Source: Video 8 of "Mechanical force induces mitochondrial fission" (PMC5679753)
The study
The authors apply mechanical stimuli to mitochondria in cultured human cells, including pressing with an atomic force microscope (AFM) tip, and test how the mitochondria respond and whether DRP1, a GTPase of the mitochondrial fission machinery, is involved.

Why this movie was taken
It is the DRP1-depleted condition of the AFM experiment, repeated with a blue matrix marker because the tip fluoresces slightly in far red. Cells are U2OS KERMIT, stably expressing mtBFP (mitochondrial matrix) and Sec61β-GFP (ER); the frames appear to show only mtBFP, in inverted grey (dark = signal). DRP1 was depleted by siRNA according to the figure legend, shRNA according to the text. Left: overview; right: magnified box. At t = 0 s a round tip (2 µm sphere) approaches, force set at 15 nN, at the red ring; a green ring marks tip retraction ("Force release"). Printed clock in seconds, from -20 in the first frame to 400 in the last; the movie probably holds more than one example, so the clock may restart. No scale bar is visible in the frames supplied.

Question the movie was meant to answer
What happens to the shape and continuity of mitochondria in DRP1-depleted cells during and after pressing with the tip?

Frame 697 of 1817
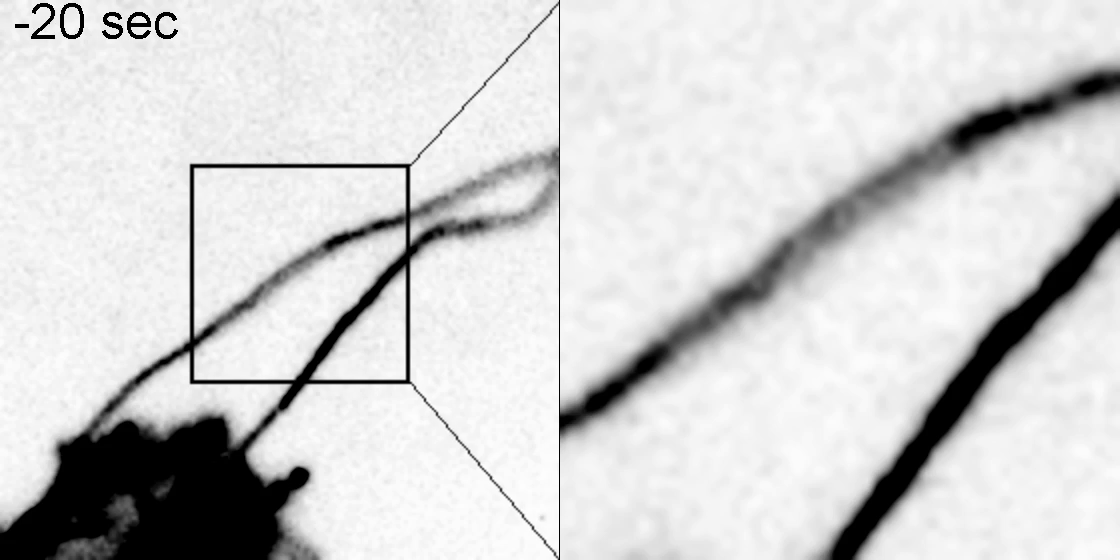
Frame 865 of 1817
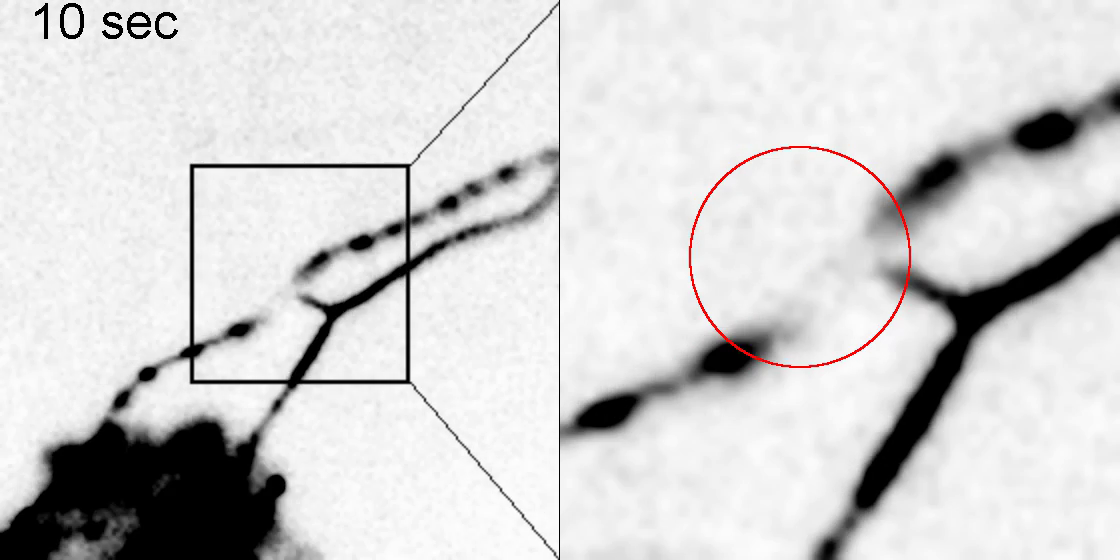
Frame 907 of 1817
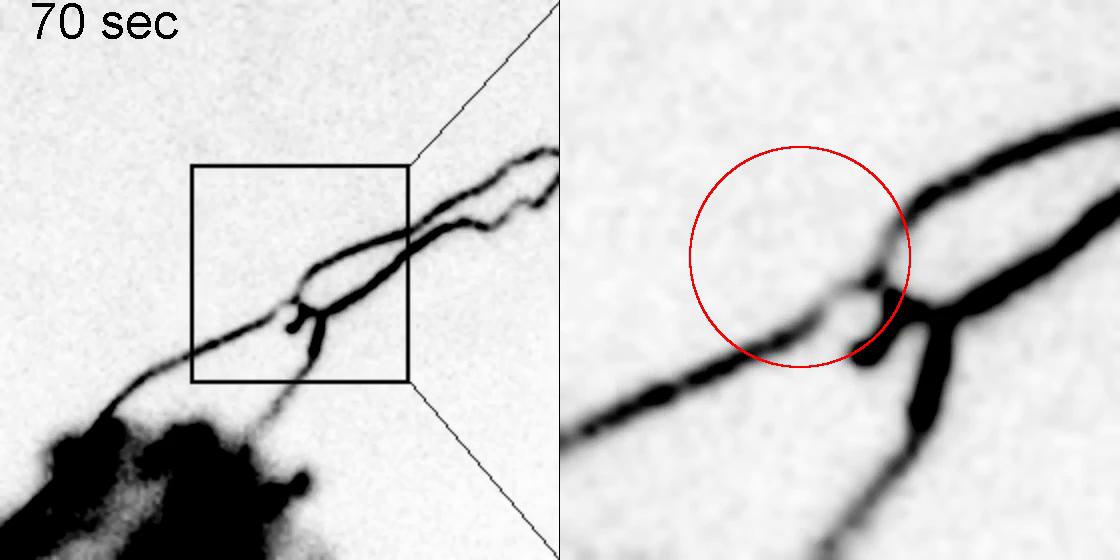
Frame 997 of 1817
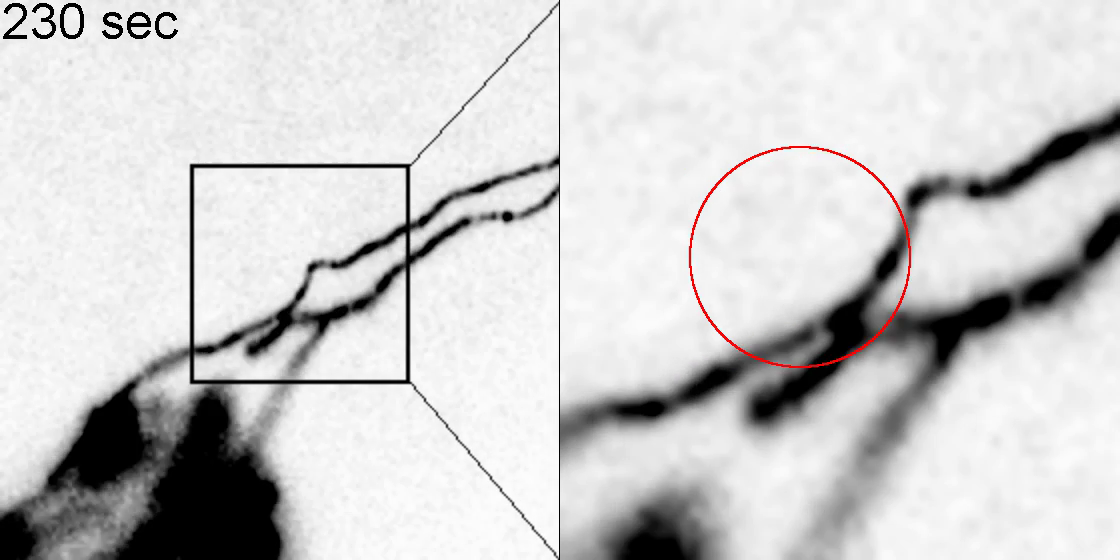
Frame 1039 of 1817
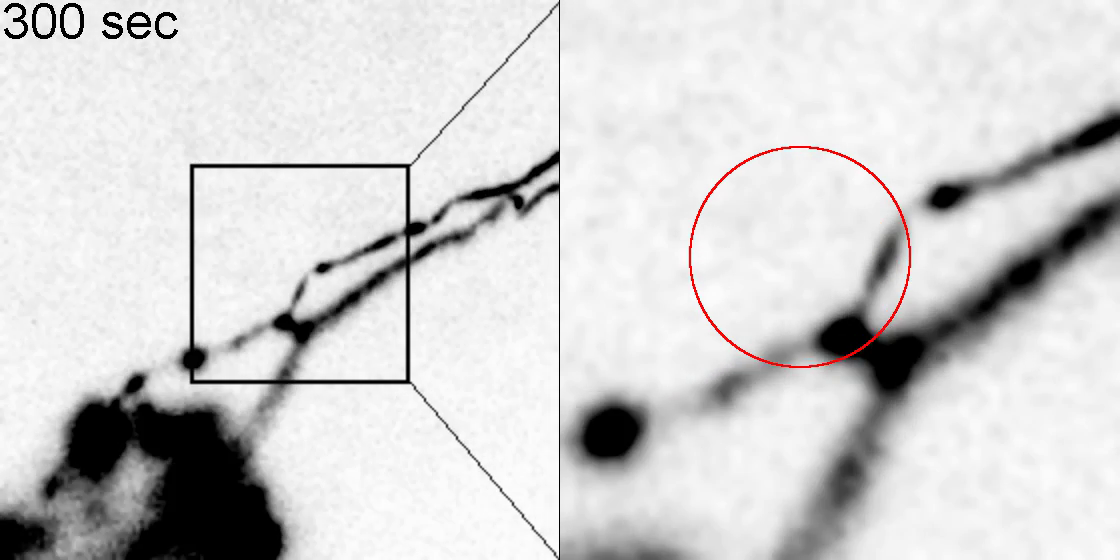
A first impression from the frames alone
A train of matrix pearls spreads far beyond the contact on one tubule but spares its close neighbour. Seen: at 0 s the matrix gap is present but the flanks are mostly even; by 10 s both flanks are rows of beads and thin necks extending well outside the ring, while the parallel neighbour bends but does not bead. Known: membrane tubes put under sudden tension can pearl, and calcium- or osmosis-driven matrix contraction can look similar. Inference: the lag after contact and the restriction to the pressed tubule favour a signal travelling along the organelle (tension, displaced matrix or internal ion/potential change) over a cytosol-wide signal. It would be long-range mechanical signalling within a mitochondrion that does not need normal DRP1 levels.

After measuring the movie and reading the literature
Pressed mitochondrion briefly turns into beads far away
In one of 17 pressing examples, the first image after contact showed the pressed mitochondrion's contents gathered into beads well away from the contact on both sides, while a nearby tubule was bent but mostly smooth; most of the beading was gone in the next image.

The tests that would show cause (fast imaging, calcium and tension reporters, unpressed controls under the same light) cannot be run on these movies, and the one that can, repetition, came out against: 1 of 17 pressing examples viewed at 10-20 s shows a long bead train.

That one event is real. In Example 2 a thin tubule of a DRP1-depleted cell is even before contact and shows only the local gap at 0 s. In the next image both flanks are rows of beads joined by faint necks, reaching the cell mass on one side and nearly the image edge on the other. Unevenness rises from 0.11-0.13 to 0.39 on the far side and 0.43 on the near side, then falls to 0.23 and 0.18 one image later. Necks lose and beads gain marker. The neighbouring tubule in the same image is much smoother, so focus or noise is not the cause.

The claim that the neighbour is spared needs trimming. It is kinked at 10 s with a branch reaching the contact, thins at its lower limb, is thicker and more clipped, and may join the pressed tubule beyond the view. It also beads itself at about 180 and 250 s. Selectivity holds for one image.

The pressed tubule beads again at printed 300 s. On the near side this is sharp (0.78, then 0.33); on the far side it is not, with values of 0.28-0.36 over the following images and 0.28 already at 170 s. The paper's figure of this cell marks release just before that image, while the movie marks it at 390 s. One label is wrong. Even if the figure is right, none of five other first-release images viewed shows a train, so I do not claim a release response. If the movie is right, beading also arises under steady load, which favours a spontaneous event.

The figures of this experiment, Figure 2 and its supplement, do not comment on beads, and the supplement skips the 10 s image; the passages read do not mention them.

The nearest paper opened shows that pulling on U2OS mitochondria gives pearls that spread along connected tubules and only there, without calcium. What is left as new is one case by pressing with DRP1 depleted. Spontaneous constriction enhanced by DRP1 loss and light-induced beading remain live rivals. I put mechanically triggered pearling at about 50%, coincidence at 25% and contact-evoked ionic contraction at 20%. Travel along the organelle is inferred, not seen.

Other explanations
1. Spontaneous or light-induced pearling that coincided with contact: about 25%. For: 1 of 17; beads recur in the pressed tubule from 300 s and in the neighbour at about 170-250 s; inner-compartment constrictions are spontaneous and stronger without DRP1; light beads DRP1-depleted fibroblast mitochondria. Against: the first train is in the first image after contact and is on both flanks; the light phenotype was not seen in other Drp1-knockdown cell types. No unpressed control exists here. 
2. Calcium or other ionic contraction set off by the contact in that mitochondrion: about 20%. For: known calcium-dependent constriction. Against: close neighbour smooth at 10 s; a matrix-only or local ER signal would still fit. 
3. The neighbour is spared only because it is thicker and clipped. This does not explain the beads but weakens the contrast. Its outer segment has clipping of 0.47 against 0.26 for the pressed tubule. 
4. Focus, noise or splice artefact: under 5%; background and neighbour in the same image are unaffected.

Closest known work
Nearest: PMC8942278 (passages opened; PLoS Biol 2022). FluidFM suction in U2OS cells gives pearls-on-a-string that propagate along connected tubules, stay confined to the pulled mitochondria, are calcium independent, and recover or divide with DRP1 recruitment. Left as new here: pressing from outside rather than pulling, and DRP1 depletion, in one event. 
PMC13627768 (passages opened; review): calcium-independent mechanical force can induce pearling. 
PMC5472732 (passages opened): spontaneous calcium-dependent inner-compartment constriction, enhanced by DRP1 loss; no external force. 
PMC11853634 (passages opened): light-caused pearl necklace in DRP1-depleted fibroblasts, absent in the other cell types tested.

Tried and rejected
Held file frames mistaken for separate times: removed. The long traced path in a check ran through the cell mass and neighbour at 10 and 20 s; only the near flank was kept. Period estimates in a check were biased by the filter and dropped. Left-flank indices late in the movie are invalid because the tubule end leaves the zone. A paired 'press and release' response was considered and downgraded: the far side does not single out 300 s, and 5 other release images show no train. Onset speed or direction cannot be measured; no scale bar. Searches 20-22, 34 and 35 found no paper on beads from AFM pressing.

